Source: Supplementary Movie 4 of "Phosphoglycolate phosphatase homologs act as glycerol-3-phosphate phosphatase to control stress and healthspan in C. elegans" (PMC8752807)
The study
The authors study three worm homologs (pgph-1, pgph-2, pgph-3) of the mammalian enzyme PGP/G3PP, which hydrolyses glycerol-3-phosphate to glycerol. They delete or overexpress these genes and measure metabolites, fat, stress resistance, lifespan and movement with age.

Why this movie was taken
It is one of a set of locomotion recordings of day 9 animals, control or from three pgph-2 overexpressing lines, on normal or 2% glucose plates. This one shows the transgenic pgph-2 overexpressing line oe6 on standard NGM agar plates, without added glucose. It is a single greyscale view with no fluorescence shown and no printed label, clock or scale bar. The methods say worms were filmed for 30 s with a Wormtracker system, and that speed, peristaltic speed and body bends per second were computed by software; the frame interval and scale are not given. A matching control movie exists but is not shown here.

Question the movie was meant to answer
How does a day 9 worm of this line move on a normal plate, in terms of body bends and speed?

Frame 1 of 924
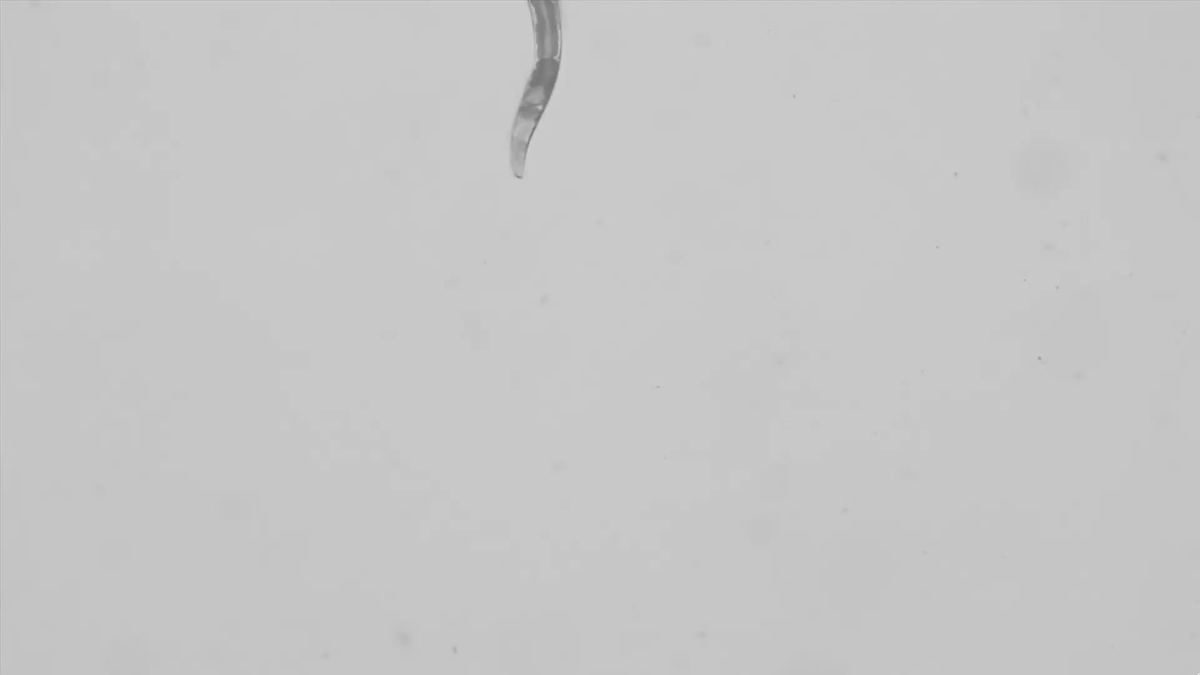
The system is the crawling circuit of an adult C. elegans. Four quadrants of body wall muscle lie under the cuticle. Excitatory cholinergic motor neurons contract the muscle on one side while GABAergic neurons relax the opposite side, and proprioceptive coupling passes each bend to the next segment. Because the worm lies on its side, these dorsal and ventral bends run along the agar surface, and a wave travelling from head to tail pushes the animal forward. In ageing worms generally, bending and speed decline as muscle and neuromuscular function deteriorate.

This day 9 animal overexpresses pgph-2, which should divert glycerol-3-phosphate to glycerol, away from lipid synthesis and energy metabolism. The recording asks how vigorously it still bends and crawls without added glucose; judging any benefit needs the control.

Only one end of the body is in view, held in a shallow S, so opposite sides of neighbouring segments are probably contracted, as in a crawling wave. Its blunt tip and paler terminal region, followed by darker tissue that is probably intestine, suggest the head, since a hermaphrodite tail usually tapers to a fine point. A single frame cannot show whether the worm is moving, or in which direction.

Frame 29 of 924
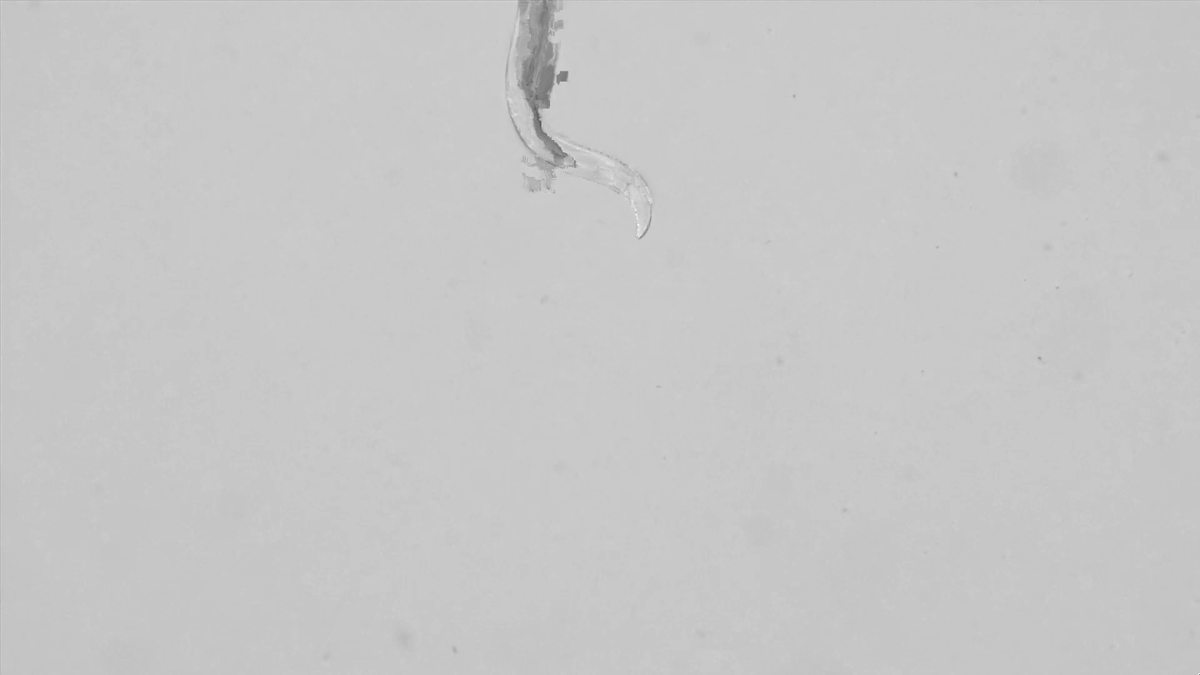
The worm is starting a new head bend and crawling forward into view. The anterior end first points almost straight out from a sharp neck bend, then curls the opposite way while its tip advances about two body widths. More body enters behind it, and the neck bend deepens, leaving opposite curvatures in neighbouring segments. This supports the earlier head assignment, because the tip leads and steers.

Underneath, head motor neurons have probably switched contraction from dorsal to ventral neck muscle, or the reverse. In C. elegans generally, stretch feedback in B-type cholinergic motor neurons then relays such a bend backward for forward crawling. The gradual curl suggests that this day 9 neuromuscular system still alternates sides well, though this is less than one full cycle.

The abrupt change of posture just after the first frame should not be read as speed, since remnants of the old image persist; the pale, glassy body is likewise a compression effect, not loss of gut contents.

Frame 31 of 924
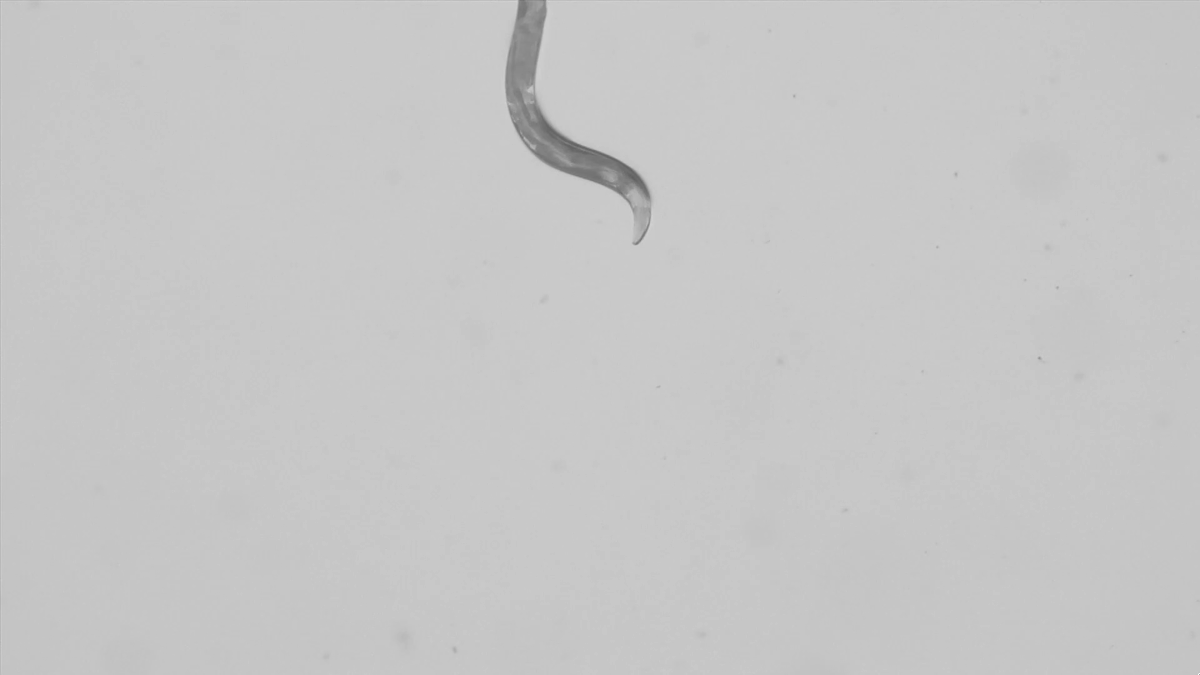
The worm holds the same crawling posture over these two frames, with opposite curvatures still paired along its front: a broad bend where the body enters view and a tighter, reversed bend near the tip. The tip edges on by only a fraction of a body width, too little to tell whether the wave has moved backward. Muscle on opposite sides of neighbouring segments is therefore probably still active.

With the image refreshed, the body is dark and continuous behind a pale, blunt tip, confirming that its glassy look was artefactual. The dark tissue is probably mostly intestine, whose granules and lipid stores scatter light, and the clear end would fit the pharynx, although no pharyngeal bulb is resolved. Head remains the better reading. The paler patches within the trunk could be gut lumen, gonad or uneven intestinal contents; transmitted light alone cannot show whether pgph-2 has changed fat.

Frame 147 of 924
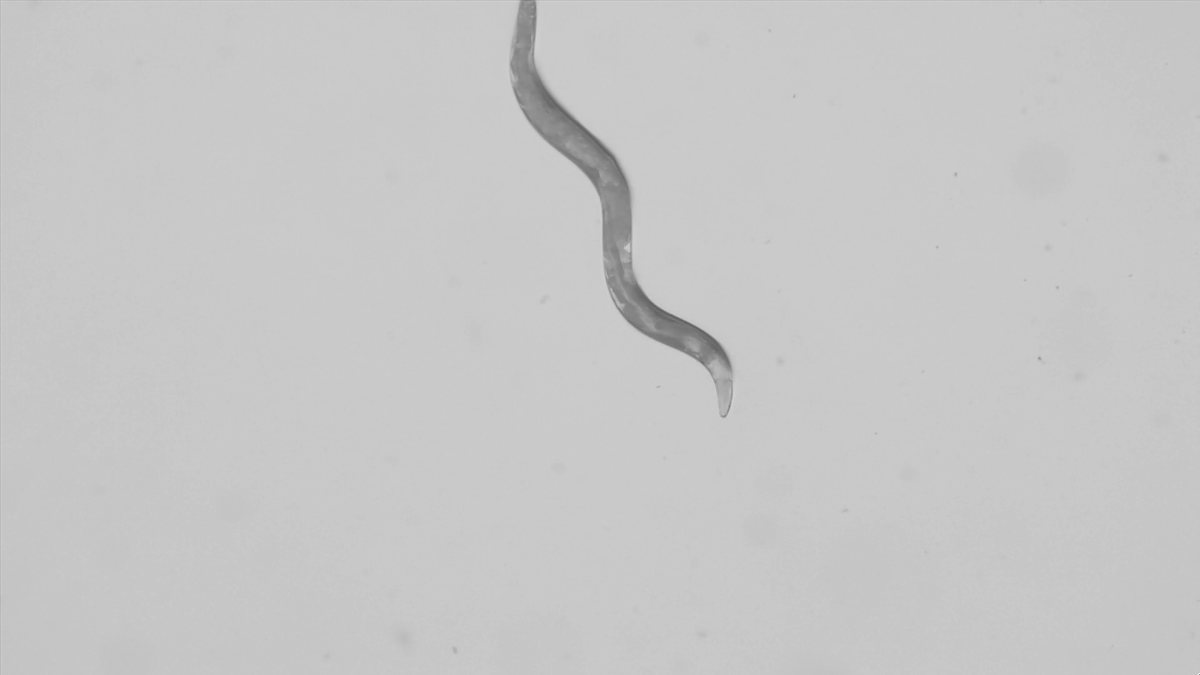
The crawling circuit completes about one full undulation cycle and drives the worm steadily forward, with no visible pause or reversal. The head swings to one side, then the other, and returns to nearly its starting posture, while the tip advances about five to six body widths. If the clip's 924 frames span the stated 30 s, this cycle took roughly 4 s.

Each head bend is passed down the trunk: the neck bend present at the start now sits well behind the head, with two newer, opposite bends ahead of it. The bends stay nearly fixed on the agar while the body slides through them, so the wave runs backward along the animal with little slip. Sequential dorsal and ventral muscle contraction, probably relayed by proprioceptive B-type neurons, fits this well.

The body now narrows where it leaves view, probably toward the tail, which strengthens the head assignment. Coordination is intact at day 9, but one cycle cannot show whether pgph-2 preserved it.

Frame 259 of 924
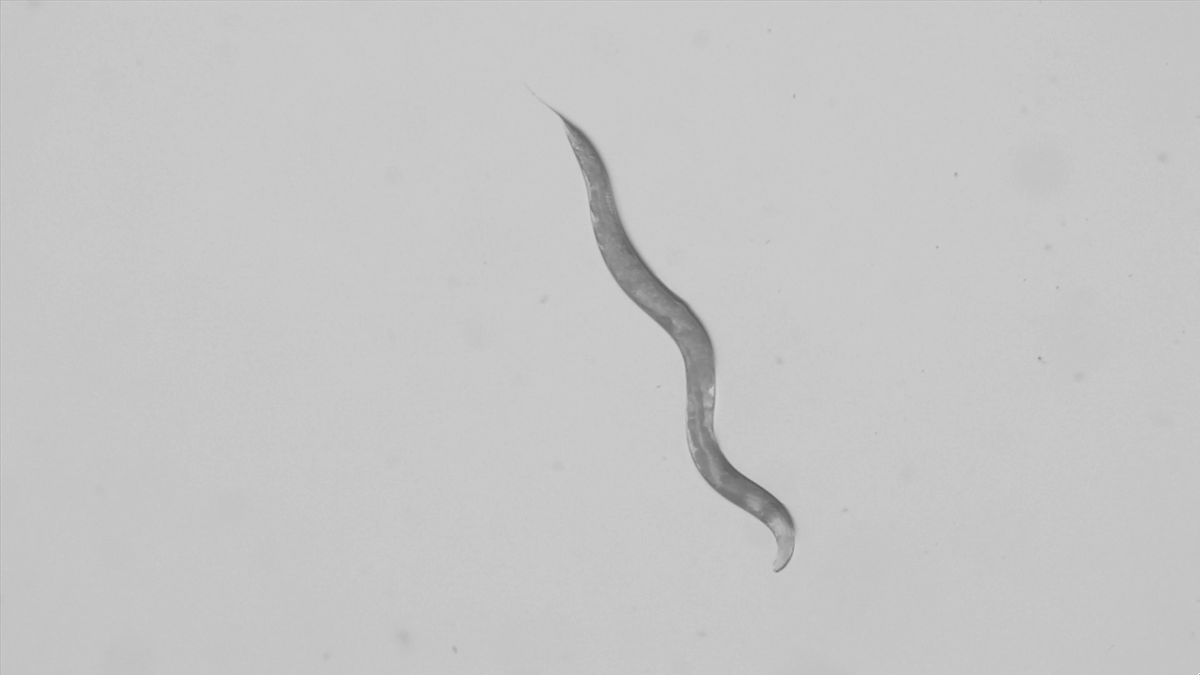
The crawling circuit repeats its cycle at nearly the same tempo, about 3.6 s if the clip spans 30 s, and carries the worm forward by roughly a third of its body length, about 5.5 body widths, again without a reversal. Its pace falls by about half only in the last quarter second, as the head enters a new bend. The fine, whip-like tail is now in view, which settles the head assignment and marks the animal as a hermaphrodite.

The head extends and sweeps slowly to one side, then flips sharply the other way before curling back. Opposing neck muscles have probably exchanged contraction and relaxation quickly at that switch. The earlier neck bend now lies near midbody and has drifted back only about one body width on the agar, so the wave again passes backward with modest slip. With the whole worm visible, alternating bends reach the rear, suggesting that neuromuscular relay and muscle work along its length.

A small midbody notch that travels with the body is probably the vulva. Two matching cycles show a stable day 9 rhythm, but not that pgph-2 is responsible.

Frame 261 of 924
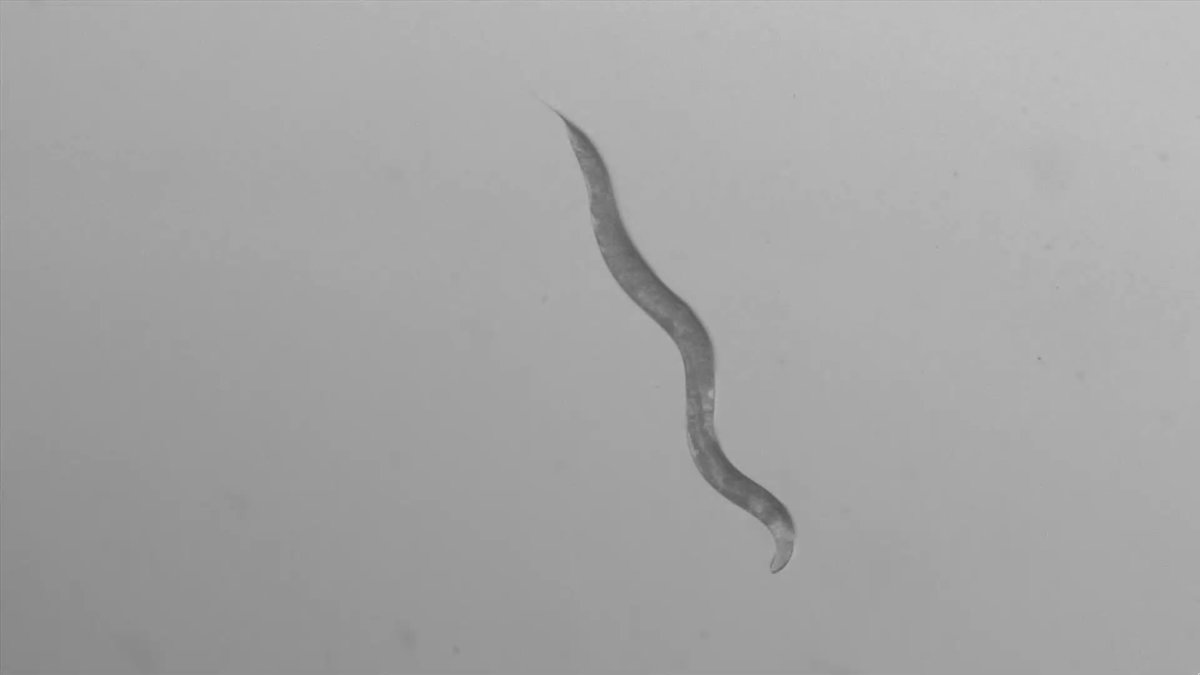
The worm holds essentially the same crawling posture across these two frames, as expected for about 0.07 s (if the clip spans 30 s) within a cycle of nearly 4 s. The head tip curls very slightly further in the direction it was already bending, so the neck muscles on the inner side of that bend probably remain contracted. The trunk bends keep their places, and any forward slip is too small to measure. The tail spike looks shorter mainly because its fine end has faded, so it should not be read as the tail pulling in.

The whole field darkens together, agar and worm alike, which points to a change in lighting or exposure rather than in tissue density or fat. The worm shows no startle or reversal, but this interval is too short to judge a response to light; the following frames could show whether its rhythm continues undisturbed.

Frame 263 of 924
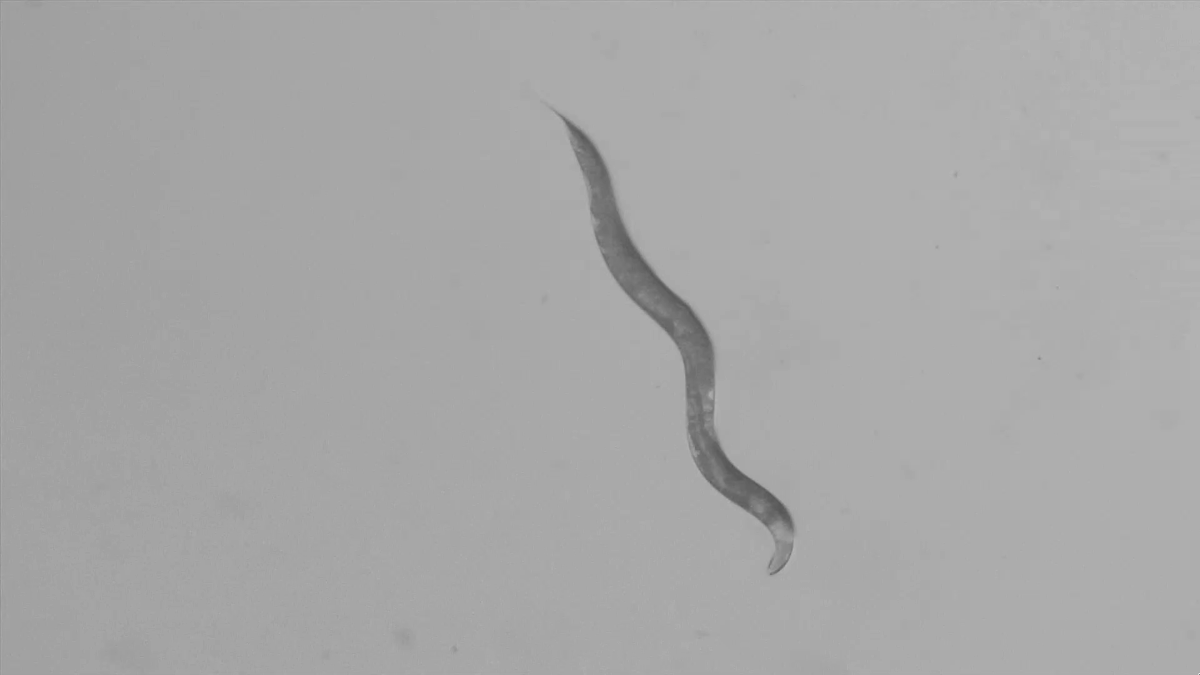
The worm is still in the same phase of its crawling cycle, with every trunk bend in place and the head only very slightly further into its existing curl. At about 0.07 s, if the clip spans 30 s, this interval is roughly a fiftieth of the cycle measured earlier. Near-stillness is therefore expected and is not evidence of a pause. The muscles on the inner side of each bend probably remain contracted, holding the wave while the head bend finishes developing, but a backward shift of the wave cannot be resolved here.

The shading of the agar evens out, but the field stays about 15% dimmer than before, and the body remains dimmed in proportion, so this is not a change in tissue or fat. An uneven, proportional loss of light points to the lamp or a shadow, so the light reaching the worm may really have fallen. The worm makes no visible response in this short time.

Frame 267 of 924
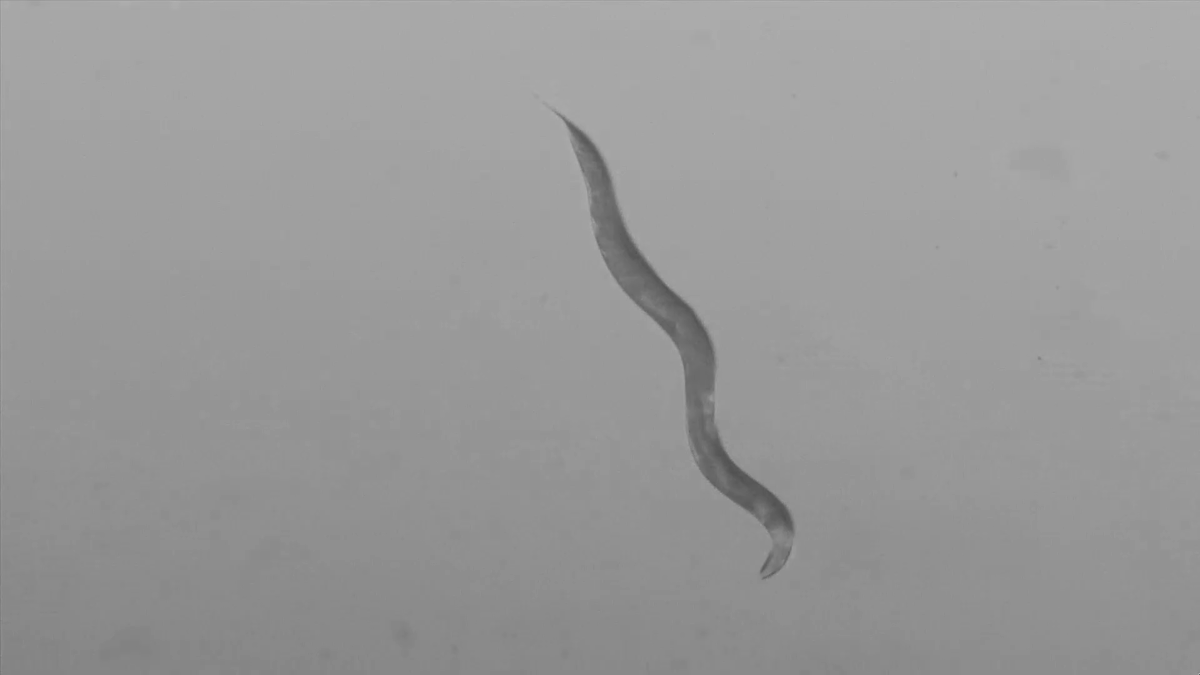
The worm is still building the same head bend. Over four frames (about 0.13 s if the clip spans 30 s), the tip swings roughly a quarter of a body width further toward the concave side, while the trunk slides forward by only about a tenth of a width along bends that keep their places. Neck muscle on that inner side is probably still shortening while the opposite side relaxes. The bend behind it is already set and appears to be held rather than deepened.

Movement concentrated at the head fits a wave that starts there and is then passed backward, but the interval is too short to show that relay.

The light falls to its lowest here, about a quarter below its earlier level, over worm and agar alike, without any change in the worm's course. C. elegans in general avoids bright short-wavelength light (PMC7755287); dimming of this kind draws no startle or reversal here. The fine tail tip is distinct again, confirming that its earlier shortening was only faded contrast.

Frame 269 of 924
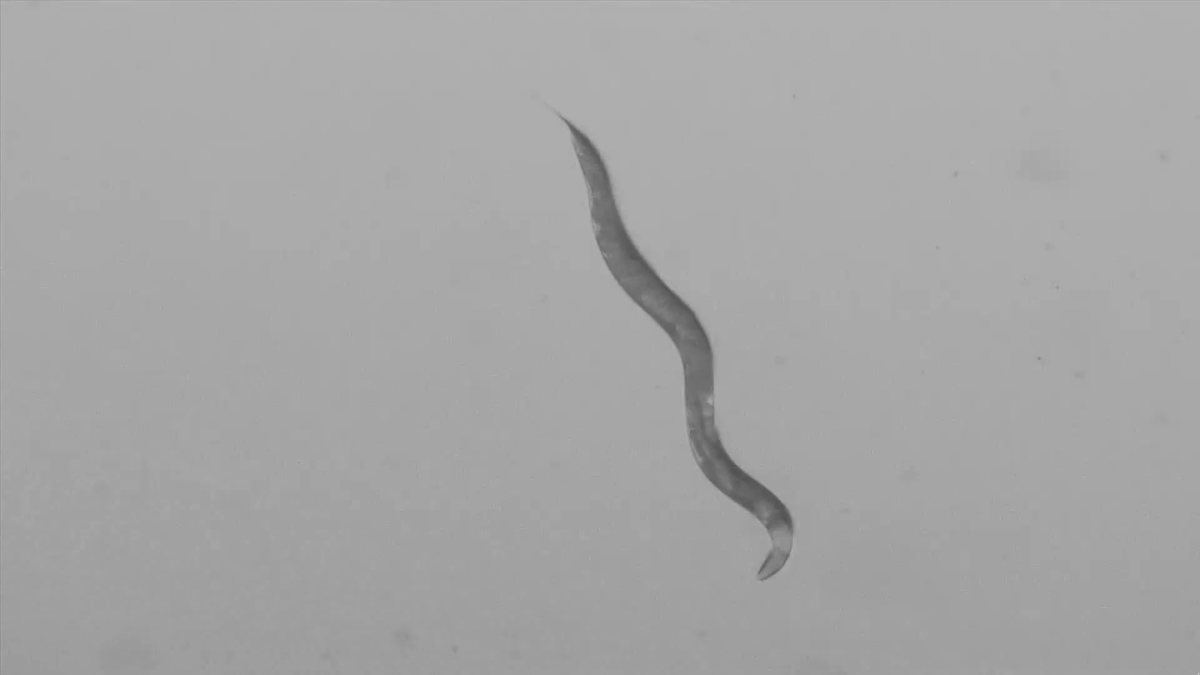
The worm keeps crawling forward in the same phase of its cycle. Over two frames (about 0.07 s if the clip spans 30 s), the head tip moves about an eighth of a body width further into its existing bend, while the trunk slips forward by roughly a twentieth. The trunk bends stay almost in place on the agar. That advance is only about half to two thirds of what the pace of the previous full cycle predicts, so propulsion probably continues along the whole body but more slowly, with muscle on the inner side of each bend still contracted. It is too close to the limit of measurement to give a firm speed.

The head moves at about the same rate as in the preceding step, which was twice as long, so the neck bend is still deepening rather than visibly nearing its limit. The agar lightens somewhat but remains clearly dimmer than before, without any change in the worm's course, so there is still no sign of a response to the loss of light.

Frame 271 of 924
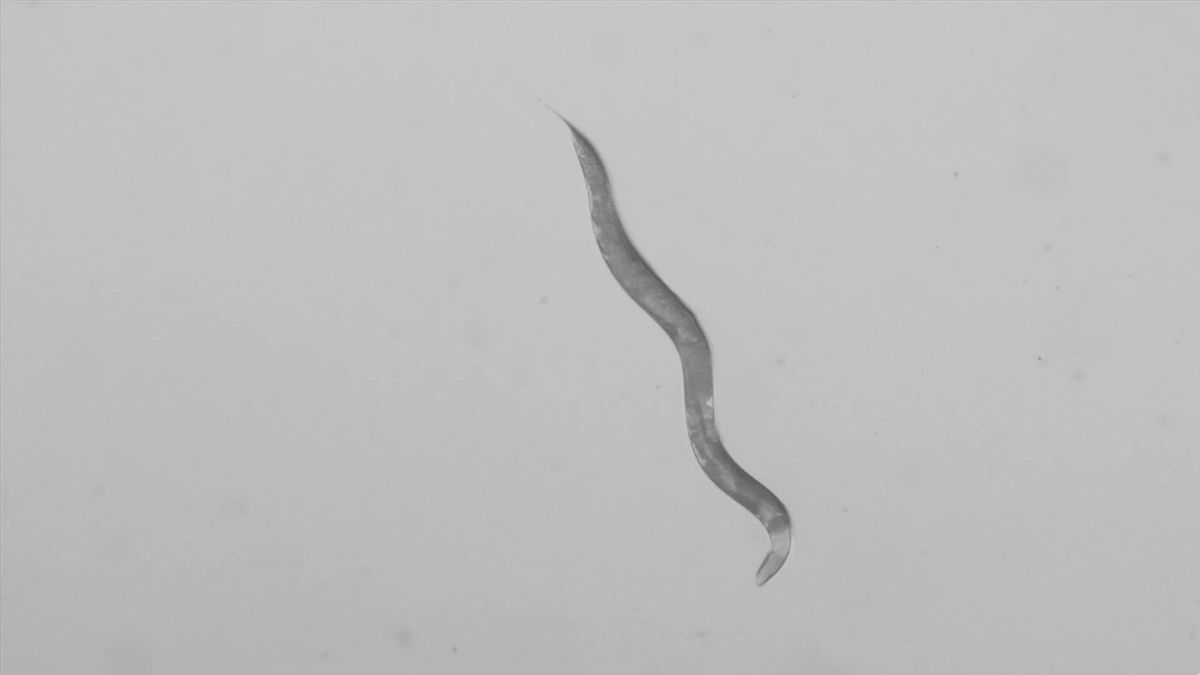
The worm keeps crawling forward, and the head now moves differently: its tip pushes ahead by about a fifth of a body width rather than swinging further into the bend. The trunk, followed by the pale patch near midbody, slips forward by less than a tenth of a body width along nearly fixed bends, at a little over half the pace of the last full cycle. The tip's extra advance may mean that the inner neck muscles have stopped shortening and the curl is beginning to open. However, the image sharpens here, so part of the step could be the head outline catching up, and a reversal of the bend is not yet shown.

The sharper view also shows dark tissue ending abruptly at the clear head region, roughly a tenth of the body length behind the tip. That fits the junction of pharynx and intestine. The worm lightens together with the agar, so its paler tissue says nothing about fat.

